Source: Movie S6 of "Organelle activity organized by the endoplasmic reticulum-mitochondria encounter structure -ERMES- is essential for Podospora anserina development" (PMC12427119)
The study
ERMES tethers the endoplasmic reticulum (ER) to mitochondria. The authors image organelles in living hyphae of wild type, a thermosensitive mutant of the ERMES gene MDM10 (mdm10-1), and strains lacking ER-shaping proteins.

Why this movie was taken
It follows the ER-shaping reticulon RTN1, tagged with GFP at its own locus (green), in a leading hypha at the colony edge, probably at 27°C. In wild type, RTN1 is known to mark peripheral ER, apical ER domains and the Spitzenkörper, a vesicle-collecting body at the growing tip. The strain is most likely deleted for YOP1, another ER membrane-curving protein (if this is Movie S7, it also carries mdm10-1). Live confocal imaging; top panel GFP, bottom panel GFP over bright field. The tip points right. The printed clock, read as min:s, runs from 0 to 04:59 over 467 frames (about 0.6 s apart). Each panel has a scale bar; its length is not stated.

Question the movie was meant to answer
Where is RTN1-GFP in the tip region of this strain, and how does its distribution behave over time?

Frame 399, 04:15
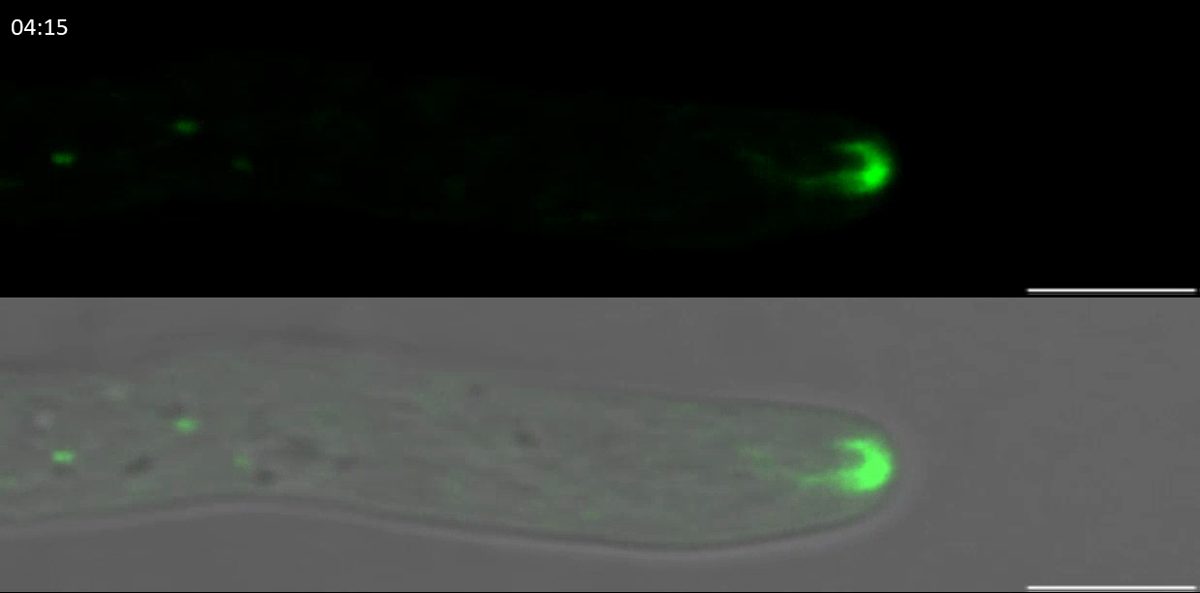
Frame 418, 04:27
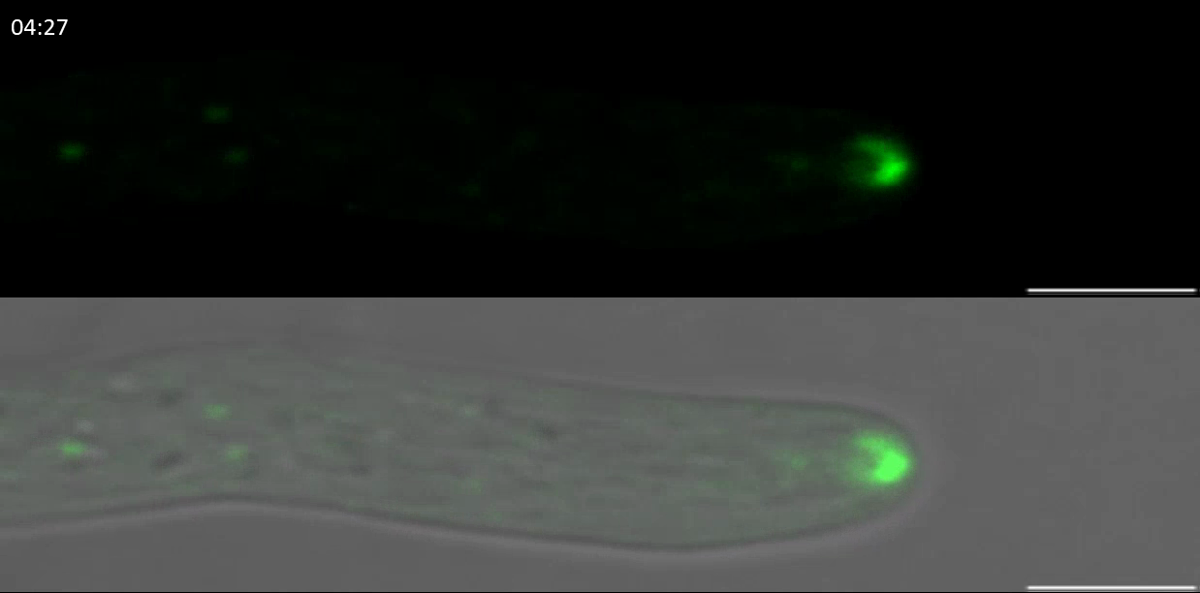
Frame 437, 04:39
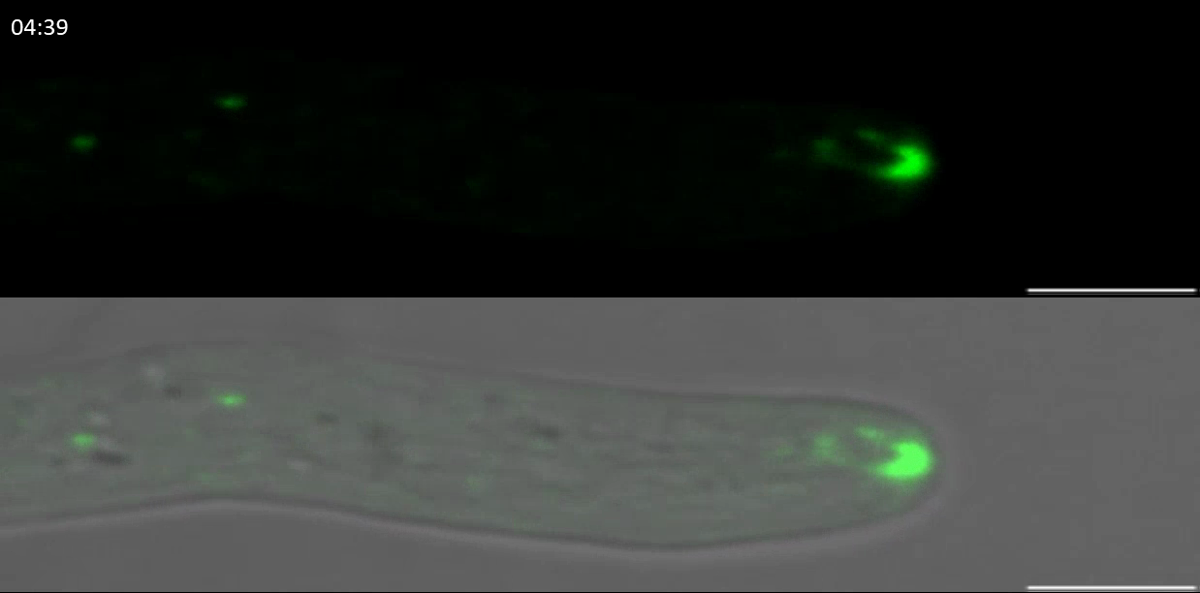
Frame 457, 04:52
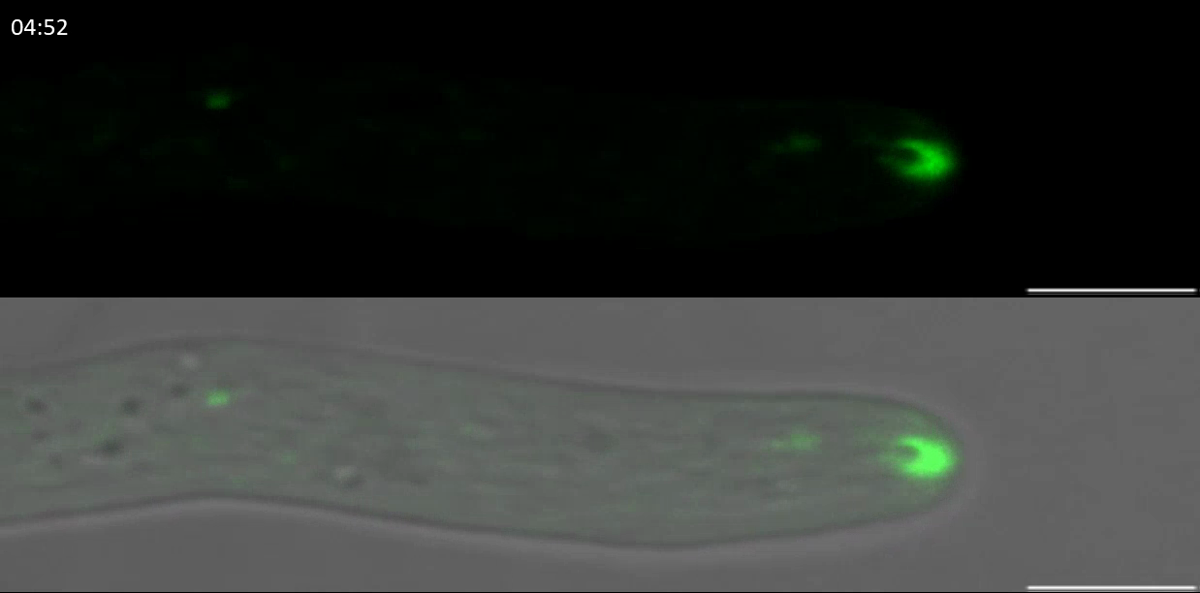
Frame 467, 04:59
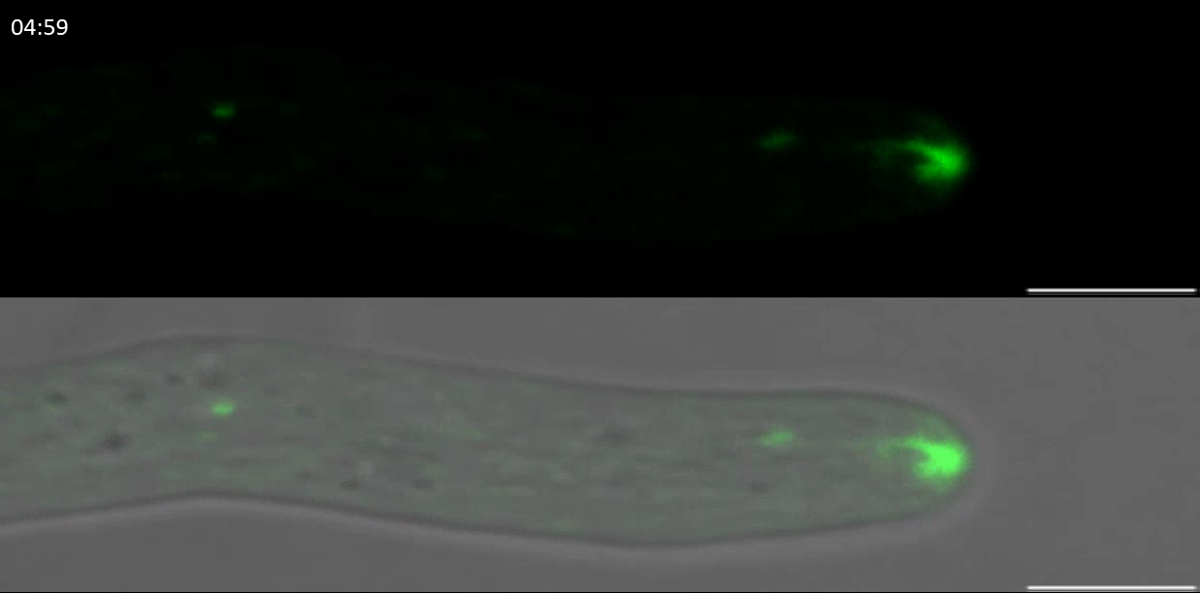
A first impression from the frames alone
Apical RTN1 forms a forward-convex cup around an unlabelled core, the reverse of the wild-type spot-in-ring. Frames: the compact head hollows into a crescent open to the rear by 04:07-04:15, partly closes near 04:27, reopens at 04:29-04:52 and narrows to a cleft by 04:59. Its brightest part lies at the very front, close to the apical wall. Known: wild-type RTN1 is a discrete punctum inside the ring of Spitzenkörper dye [PMC8546617]. Inference: RTN1-rich ER may wrap the vesicle cluster or an organelle. If the core is the vesicle supply, vesicles must pass through or around the cup, yet the tip keeps extending. A folded sheet rotating in depth could also produce the shape.

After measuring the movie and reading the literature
Bright ER spot at fungal tip grows prongs
In one filmed filament, probably lacking an ER-shaping protein, the bright ER-protein spot at the growing tip gains backward arms that make it look like a cup, while the spot itself stays in place; what lies between the arms was not labelled.

The deciding tests, a depth series and a vesicle marker, do not exist in this material, so nothing here identifies what lies inside the cup.

At the tip of a growing Podospora hypha the reticulon RTN1 normally shows as a small bright spot in the Spitzenkörper. In this movie, most likely the yop1 deletion, the spot becomes a crescent open to the rear. The shape is real: 56 of 467 frames, in four runs from frame 384, with more than half of these frames essentially unsaturated. Heavy clipping at frames 175-340 could hide earlier weak cups, and hooks are visible at frames 1-28 and 295.

Does the membrane wrap the vesicle core? In the main movie the measurements speak against it. The bright front stays 1.15-1.26 µm from the bright-field halo, as in solid frames (1.17) and close to the wild-type spot (1.01), and its axial thickness is unchanged. The hollow lies behind that place, at 1.75-1.98 µm. In all four runs the arms brighten, while the centre is no dimmer than in unsaturated solid frames. A lower strand already trails at frame 364, an upper arm grows by 390, and it later breaks off. The cup is best read as a spot that gained prongs. Two measurements cut the other way: the front is wider in cups, and the centre was brighter in the saturated frames 305-330.

The shape recurs in one of three other movies. The probable double mutant has dips in 178 of 467 frames, with hooks and closed rings. There the strand reading is weaker: the front is thinner in cups than in solid frames, the centre does dim, and the hollow lies near the wild-type spot distance. Partial wrapping stays open in that hypha. The probable wild type has 3 of 381 frames. The mdm10-1 tip is too crowded to judge, so a dependence on YOP1 is not shown. Each strain is one hypha, assigned by file order and appearance.

The source paper reports the parts: strands extending backward or laterally from the Spitzenkörper in the yop1 deletion, with detaching segments, and Fig. 5D shows a head with a side arm and a rear strand. It does not describe cups or rings, and its axial line scans could not reveal them. Supplementary Figs S1 and S2 show other markers. Vesicle crescents are known in Botrytis, but they line the dome. What is left as new is small: the geometry and timing of the fork, and the rings in one double-mutant hypha.

Bright field could not show the contents of the hollow. Growth speed did not vary detectably with the cup, a weak null.

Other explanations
1. RTN1 membrane wraps the vesicle core. Main movie about 8%; open in s08 (about 15%). For: dim hollow, closed rings in s08, hollow in s08 near the wild-type spot distance, centre signal falls in s08. Against, main movie: hollow is 0.7-1.0 µm behind the wild-type spot position; front unmoved and not thinned; centre no dimmer than before. Halo distance depends on focus, so comparisons between hyphae are weak.
2. Curved or tilted sheet, or a mass moving in depth. About 15%. For: one plane; head blurs at 408-418; front widens. Against: arms grow and detach one at a time. Not separable from strands in 2D.
3. RTN1 in an apical vesicle crescent as in other fungi. About 2%. Against: those line the plasma membrane in time projections; here arms enter the cytoplasm. Growth speed did not vary with the dip, but that test is weak.
4. Clipping, bleaching, compression. <2%. Against: unsaturated cups and unsaturated solid spots both exist.

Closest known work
- PMC12427119 (opened): nearest. Same strains and, probably, this movie; reports strands backward and lateral from the Spitzenkörper. Left as new: only the naming and timing of the cup, and the rings in s08.
- PMC8546617 (opened in passages): wild-type RTN1-GFP is a punctum inside annular FM4-64, read as the core. Differs: no RTN1 cup in the passages read.
- PMC12704382 (opened in passages): Botrytis chitin-synthase vesicles form a spheroid or crescent under the dome. Differs: vesicles, time projection, membrane-lining.
- PMC3691152 and PMC10409813 (search abstracts only): Aspergillus ER strands stay out of the dome; a fission yeast REEP needed for cup-like phagophores. Loose relatives.

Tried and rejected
- Bright-field content of the hollow: a dark speck appears in or beside it in the red channel, but the channel also darkens under solid heads and the luma residual rings at GFP edges. Treated as overlay/compression artefact; uninformative.
- First dip metric scored wild type 79/387, from unrelated ER patches and frames at the image edge; replaced by a local metric.
- Growth speed against dip: no relation (main rho -0.04, p=0.87; s08 0.18, p=0.46; s05 0.04, p=0.90). Noisy windows and no positive control, so weak.
- 'Front unchanged' does not hold in every measure: transverse width rises in the main movie, and in s08 the front thins and the centre dims. The general strand claim was therefore narrowed to the main movie.
- s06 not used as a negative or positive.

